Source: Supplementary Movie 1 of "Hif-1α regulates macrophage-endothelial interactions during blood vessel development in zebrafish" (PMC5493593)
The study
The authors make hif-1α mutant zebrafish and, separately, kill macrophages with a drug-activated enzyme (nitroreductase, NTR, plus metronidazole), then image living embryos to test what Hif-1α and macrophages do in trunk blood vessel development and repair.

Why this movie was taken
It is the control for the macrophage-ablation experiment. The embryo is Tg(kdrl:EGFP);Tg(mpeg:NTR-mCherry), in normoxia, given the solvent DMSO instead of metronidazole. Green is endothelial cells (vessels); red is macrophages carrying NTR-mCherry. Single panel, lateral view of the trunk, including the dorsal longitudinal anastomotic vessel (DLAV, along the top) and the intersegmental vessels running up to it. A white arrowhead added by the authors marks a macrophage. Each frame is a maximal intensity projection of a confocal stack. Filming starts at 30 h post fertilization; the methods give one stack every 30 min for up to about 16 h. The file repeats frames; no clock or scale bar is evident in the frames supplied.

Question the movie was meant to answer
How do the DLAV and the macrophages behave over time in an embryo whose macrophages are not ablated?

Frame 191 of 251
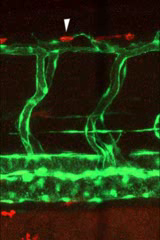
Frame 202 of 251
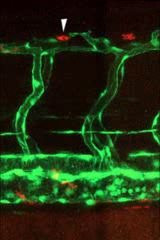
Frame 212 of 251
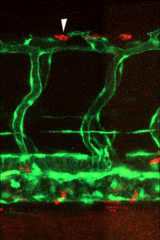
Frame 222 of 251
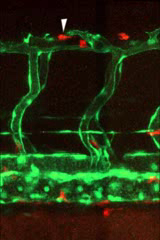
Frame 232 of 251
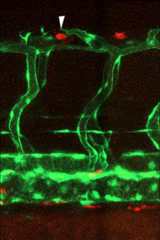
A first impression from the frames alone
Macrophages visit the arch's far foot intermittently while the link persists. Seen: when the arch first looks continuous (185-191), the far-junction macrophage reaches a long thin arm to that foot. It has withdrawn by 193-202, yet the arch stays. NTR-mCherry returns at the foot at 212-221, becomes a compact body under the arch at 222-228, dims at 232-235, and overlaps the foot again at 242-250. The arch meanwhile goes from smooth to meshed, thick, then thin and beaded. Inference: macrophages may be needed briefly to bring tips together, then return to inspect or prune a new junction. Ordinary probing of a structurally novel site is equally possible. That the arch crosses the midline is unproven.

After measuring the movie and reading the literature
Roaming macrophages pass a newly bridged vessel sprout
In one zebrafish embryo, macrophage signal appeared beside a single new vessel arch in 4 of 7 snapshots, but the arch's tips were already nearly joined before the first of these, and the pattern is no more clustered around the arch than chance would give.

What cannot be tested comes first. This is one arch in one embryo, seen in projection about every 30 min. Contact in depth, cell identity between snapshots, and any effect on the arch are untested. The timing tests that could be run went against a special link.

A thin endothelial arch forms above the dorsal anastomotic vessel. The reader saw macrophage signal come and go at its far foot and suggested macrophages join the tips and then return to inspect the junction. The coming and going is real: after drift correction, red is at the foot in 4 of 7 acquisitions from the 19th on, in three bouts (19; 22-23; 25), the last only 16 pixels.

The proposed role in joining does not fit well. One acquisition before the arm appears, the weakest point between the tips is already about 53 grey levels, against 12 and 6 in the two earlier acquisitions, and no red is at the foot. A contact within the gap cannot be excluded.

Nor does one cell's arm explain all of it. Two macrophages are nearly stationary. In acquisition 23 a third full-sized body lies under the arch while both remain; in 22 the streak is detached from the far body, though in 19 it is joined to it. In 24 the foot is empty and the arrowed cell's outline is larger.

The passes are not clearly tied to the arch. The same columns held red in acquisitions 3-6, before it existed. Four of 7 against 4 of 18 gives p = 0.16; a circular-shift test gives 0.40. Left-hand sprouts grew strongly in 22-25 with no mobile red. In the ablated and mutant embryos red bodies sweep along a sprout-free vessel, in 3 of 27 and 5 of 29 samples. Against this reading, the late foot is occupied more often than the late left window (4 of 7 against 1 of 7), so weak attraction remains possible. In the dorsal wild-type movie macrophage signal at one bridge is lasting (28 of 30 acquisitions), and weaker red is present at the second throughout. Intermittent visiting did not repeat.

Passing mobile cells beside two resident ones is the simplest account, at about 65%; that successive red objects are one traveller is inferred. The arch grows over the period seen, with no sign of pruning.

The paper reports macrophage association with these sprouts, and Fig. 4b appears to print two of these snapshots without comment. Macrophages at anastomosis sites are known from retina and zebrafish wounds. What is left is a minor, single-embryo detail.

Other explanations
1) A macrophage arm brings the tips together: about 5%. For: the streak is present in the first fully continuous acquisition. Against: a near-continuous bridge one acquisition earlier with no red at the foot. A contact inside a 30-min gap cannot be excluded.
2) Inspection or pruning of the new junction: about 10%. For: Movie 4 and Fig. 6b, macrophage contact before regression at 58+ hpf. Against: the arch is kept and grows over the 4 h seen; later pruning is untested.
3) All foot signal is the far resident's arm: about 10%. Fits acquisition 19; does not fit the separate body in 23.
4) Mobile cells drawn to the arch by sprout signals: about 10%. For: 4 of 7 against 1 of 7 elsewhere late. Against: p = 0.16 to 0.40, and no mobile red at the left sprouts in 22-25.
5) Overlap of different depths in projection: compatible with any of these and untestable here.
6) Artefact: under 3% for 19, 22 and 23; about 15% for the small spot in 25.

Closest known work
Nearest: PMC5493593 (source; opened): same embryo and association of macrophages with DLAV sprouts. Left as new: only the order (near-join before arm) and the third body, each seen once. 
PMC3018482 (opened at passages): microglia at tip-cell anastomosis sites in mouse retina; stimulate sprouting in culture by soluble factors without contact. It also describes Fantin 2010 (macrophages at tip-cell contact points, including zebrafish intersomitic vessels), which I did not find or open. 
PMC6028026 (opened at passages): zebrafish wounds; macrophages stay with vessels through sprouting and anastomosis and later act in regression; contact there lasts, whereas here foot signal is intermittent. 
PMC4401649 and PMC8380458: search openings only, not opened; pruning and anastomosis mechanics.

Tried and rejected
Needed and not possible here: depth-resolved contact; minute-scale tracking; ablation of the visiting cell; link stability without visits (no link forms in the ablated movie). 
Ran, no support: Fisher p = 0.16 and circular shift p = 0.40 or 0.20 for visits tied to the arch. 
Undecided: whether the acquisition-19 streak is the far cell's arm (body sum 7,366, 6,244, 7,938, within its usual fluctuation). 
Corrected from my first version: 'every visit is one snapshot' (22-23 are consecutive); 'second Movie 3 bridge has little macrophage signal' (some red in all 30 acquisitions).

